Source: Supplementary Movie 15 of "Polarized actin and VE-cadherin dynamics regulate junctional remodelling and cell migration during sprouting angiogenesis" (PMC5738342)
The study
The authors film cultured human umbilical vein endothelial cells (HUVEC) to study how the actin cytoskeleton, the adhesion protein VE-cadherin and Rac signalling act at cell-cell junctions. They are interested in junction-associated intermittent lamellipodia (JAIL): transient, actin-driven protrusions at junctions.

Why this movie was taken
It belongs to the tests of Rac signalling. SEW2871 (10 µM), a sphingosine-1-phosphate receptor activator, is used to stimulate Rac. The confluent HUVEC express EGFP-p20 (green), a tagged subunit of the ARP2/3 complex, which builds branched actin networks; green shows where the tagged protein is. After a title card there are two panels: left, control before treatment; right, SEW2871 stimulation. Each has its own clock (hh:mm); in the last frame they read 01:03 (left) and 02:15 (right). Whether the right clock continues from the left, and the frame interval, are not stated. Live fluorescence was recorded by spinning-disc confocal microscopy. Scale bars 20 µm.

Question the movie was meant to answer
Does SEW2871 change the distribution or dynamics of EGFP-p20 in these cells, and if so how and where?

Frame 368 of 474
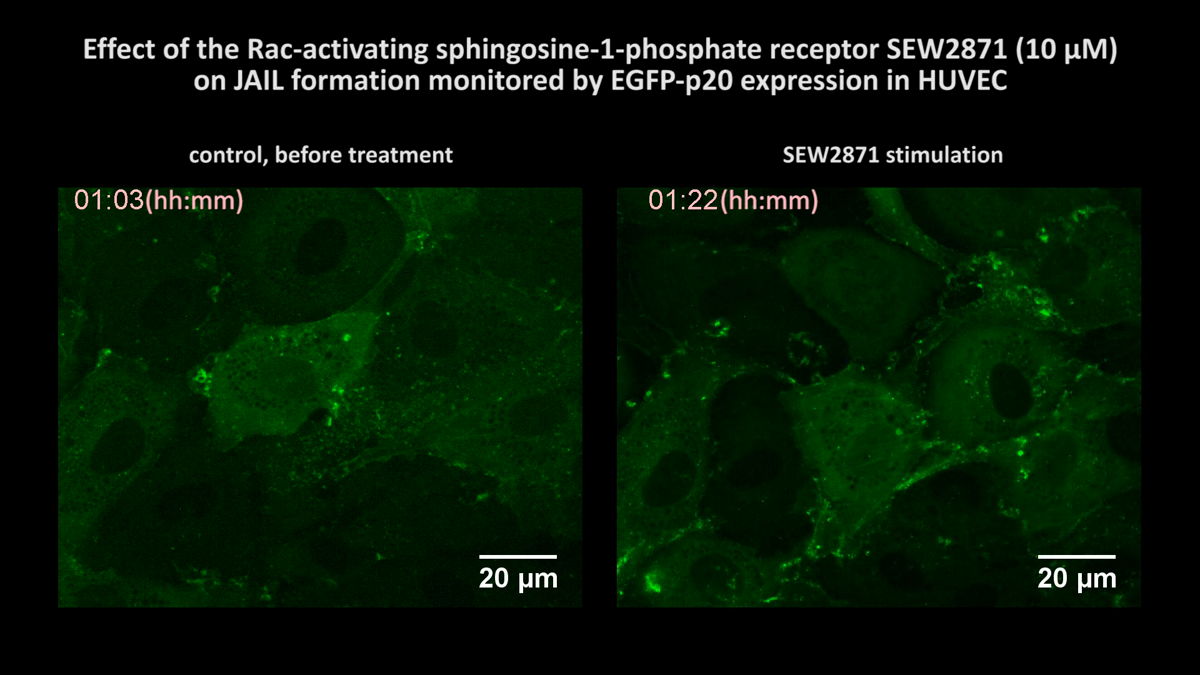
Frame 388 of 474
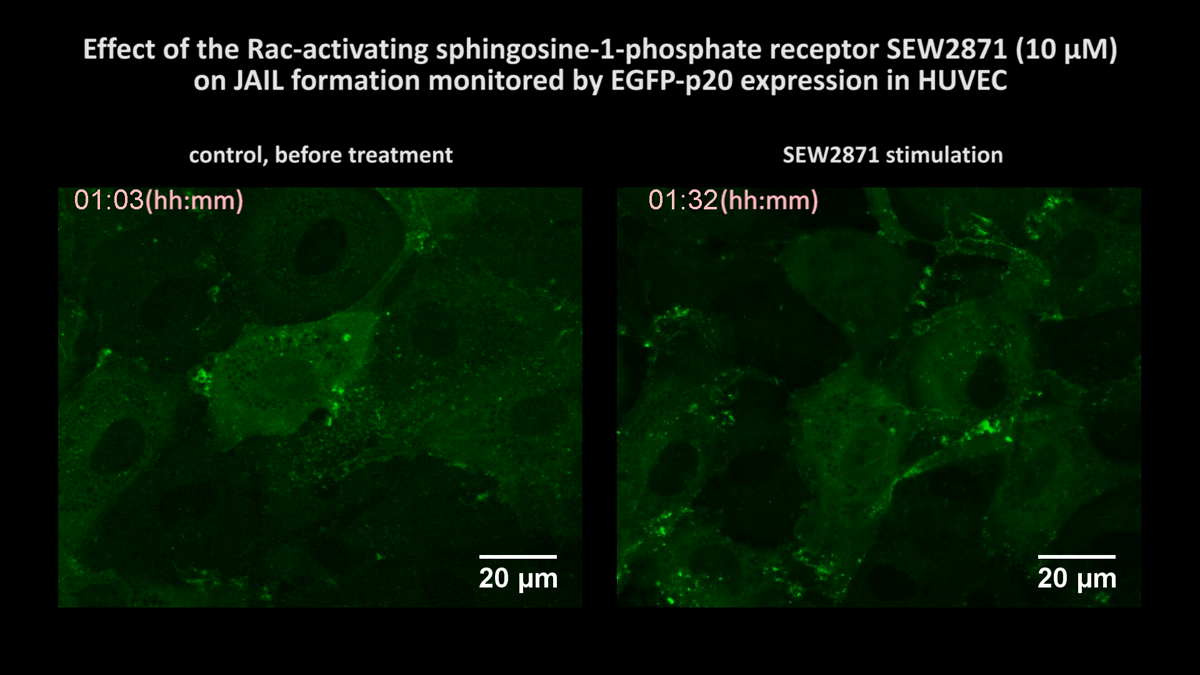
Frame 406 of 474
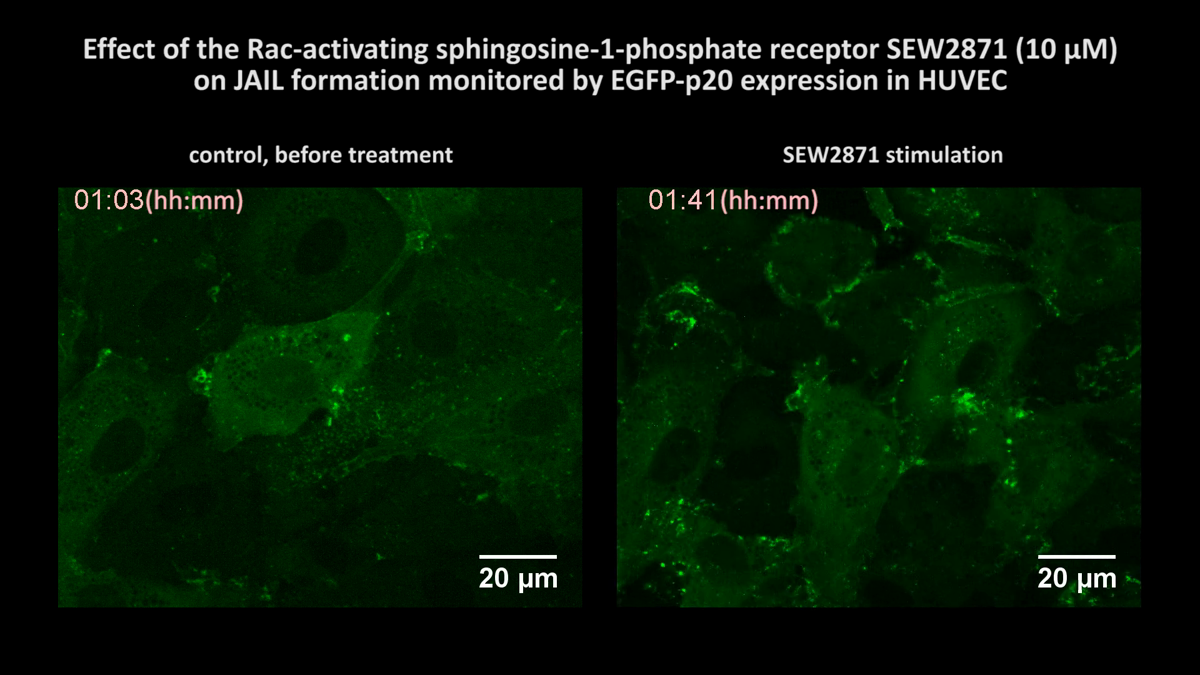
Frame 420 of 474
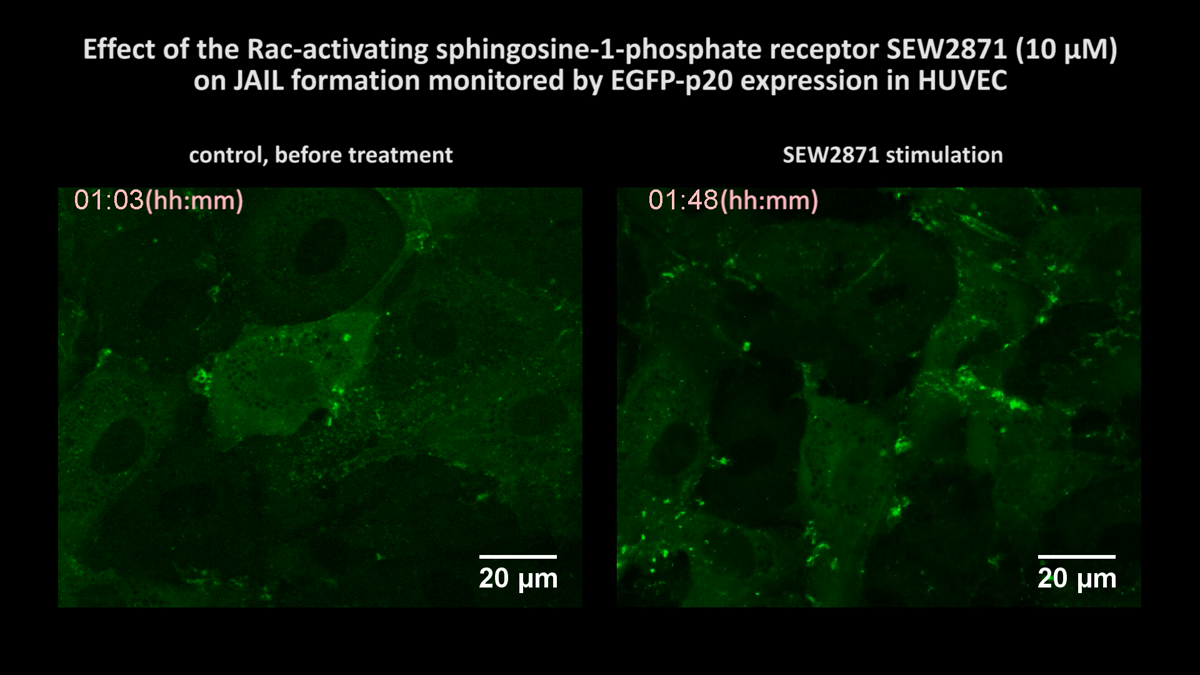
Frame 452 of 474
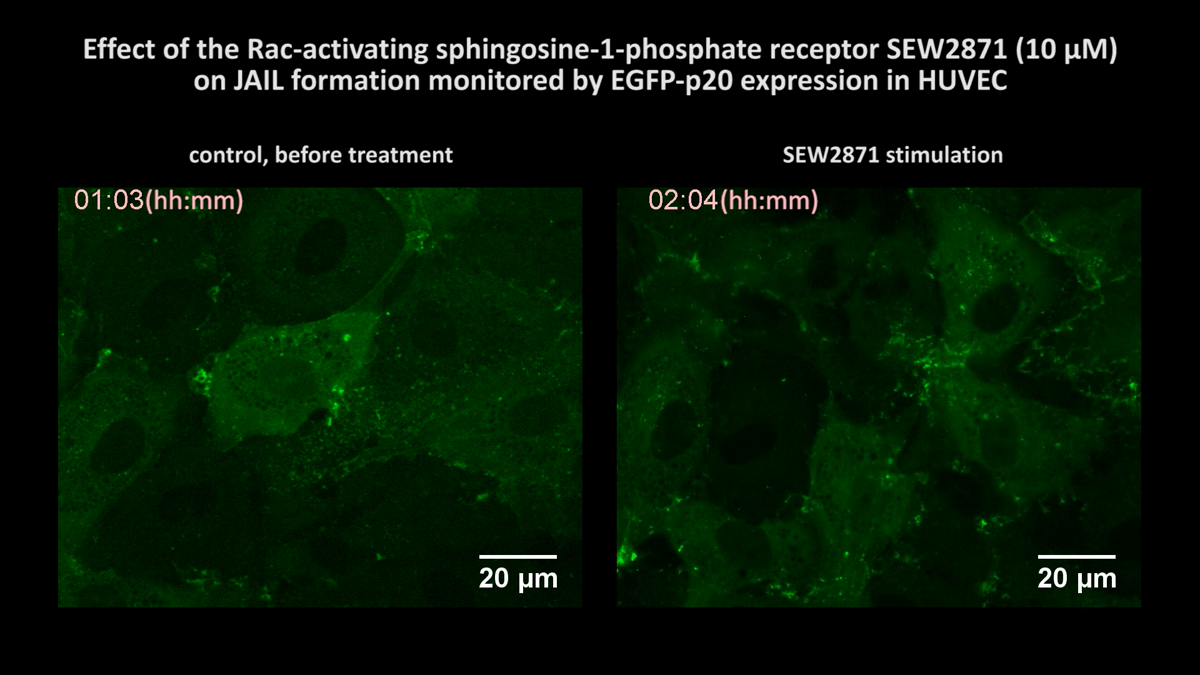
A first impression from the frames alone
A junctional ARP2/3 site persists for nearly an hour and becomes a migrating front. An EGFP-p20 arc below the right neighbour is present from about 01:22. It breaks into a lobe at 01:34–01:35, becomes a ragged band over 20 µm long by 01:41–01:48, condenses to a focus at 01:53–01:56, frays into a fan by 02:04, and advances about 10 µm by 02:15. JAILs are defined as transient, yet here activity at one contact is carried forward while the contact narrows and a dark wedge opens. This suggests a transition from junction repair to a leading lamellipodium, perhaps when VE-cadherin contact falls below a level that can switch off branching. Continuity between each stage is likely but not proven.

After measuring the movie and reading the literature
Actin-building patch at cell border becomes migrating front
In one of one filmed field of blood-vessel cells, one patch of an actin-building protein at a cell border could be followed for about half an hour and then ended as the migrating front of one cell, but nothing here shows that the drug or a loss of adhesion protein caused it.

What could not be tested comes first. VE-cadherin is not imaged in this movie, so the proposed cause cannot be checked. A drug effect on persistence came out negative: with edges excluded and equal time windows, the longest EGFP-p20 chains in the control are 21, 17 and 10 min at three thresholds, and the treated windows match them except for the one site discussed here. Everything below concerns 1 site in 1 field.

Endothelial junctions are normally patched by small lamellipodia, 1-5 um in size and in time frames of 5 min. The first reader proposed that one such site stayed on for nearly an hour and became a migrating front. The beginning is wrong. The long arc is the lower edge of a thin strip from the central cell; it is still in place while a separate lobe has appeared some 20 um to its right, and it fades where it is.

The middle holds up. From 01:31 to 02:02 each minute's patch overlaps the next, though some links are weak (0.10 at frame 420). The chain is 32 or 27 min at two thresholds and splits into 20 and 17 min at a lower one. Shuffling the order of the same images in the same region gives at most 11 min in 200 trials. The site was picked for looking persistent, so this shows ordered continuity, not rarity. The end, a fan becoming a broad lamellipodium by 02:15, is clear by eye but not by tracker, which breaks at frame 450. The leading coordinate moves about 38 um, about 20 um in the last 16 min.

The front most likely belongs to the lower right cell. Cytoplasm maps show the lobe joining that cell, which ends elongated with the front at its tip. While cells overlap, ownership is inferred. Only 30% of bright pixels survive 1 min and 10% survive 5 min, so the zone is renewed rather than static. The dark wedge is no dimmer than weakly expressing cells.

In the two-colour Movie 3, long p20 chains lay on higher, not lower, VE-cadherin signal in every setting. This is against the threshold idea but confounded. No other movie gave a clean repeat (0 of 3).

The paper reports large JAIL at migrating poles and more JAIL after SEW2871; Figs. 7 and 8 and Supplementary Fig. 7 do not show this event. The nearest paper, PMC7815704, already links polar JAIL to migration and polarity. What is left is one minute-by-minute history of a front forming at a contact: a single new example of a known behaviour.

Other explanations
1. One continuous repair site converts into a front because VE-cadherin falls below a threshold (first reader): about 8%. For: contact narrows while activity persists. Against: the starting arc is another edge. The test needed, VE-cadherin at this contact, cannot be run. In Movie 3, long p20 chains (>=12 min) sat on higher relative VE-cadherin signal than short ones (<=4 min): 2.3-2.95 against 1.95-2.10, and after masking 2.30-2.76 against 1.88-2.16. Direction is opposite to the idea in all eight threshold/scale settings, but cytoplasmic VE-cadherin and blobs confound it.
2. Unrelated short patches from two or three cells in succession: about 14%. For: weak link at 420, hop at 420-422, break at 450, splitting at threshold 0.08. Against: order-shuffled images of the same region give at most 11 min; the cytoplasm outline moves with the patch. A slow succession of adjacent patches would also pass the shuffle test.
3. The network belongs mainly to the right neighbour's retracting rear: about 5%, likely as a contribution. Against: the final front lies beyond it.
4. Focus, splicing or display artefact: under 3%. Duplicates are regular and panel median is stable at 25-30.

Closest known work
Nearest: PMC7815704 (opened): JAIL of 1-5 um "in time frames of 5 min"; large JAIL at the leading pole drive polarised migration; asymmetric JAIL are suggested to help establish polarity. Left as new: only a minute-by-minute history of one contact, once.
PMC5738342 (source, opened): same movie and the same idea of large JAIL at migrating poles; no single-site history in what I read.
PMC6119192 (opened): zebrafish junction-based lamellipodia, median 6 min, oscillating, oriented with movement; a similar ratchet, no long-lived site in the passages read.
PMC4320108 (opened): S1P on HUVEC briefly raises local lamellipodia; minutes, not half an hour.
PMC7411154 and PMC8784505: titles and abstracts only.

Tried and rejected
Fixed-point longest-run map: dominated by scale bar, clock and title frame; redone with masks. Tracking back through the arc: chain stops at 384. Arc intensity: box catches neighbours, not used. Drug effect on longest chains: edge-excluded, window-matched comparison shows none beyond this site, so my earlier suggestion that SEW2871 favours it is withdrawn. First time-shuffle over the whole film was too easy; replaced by the same-window shuffle. Movie 3 comparison run twice: direction against the VE-cadherin idea, still confounded. Grey-level additivity: not decisive.

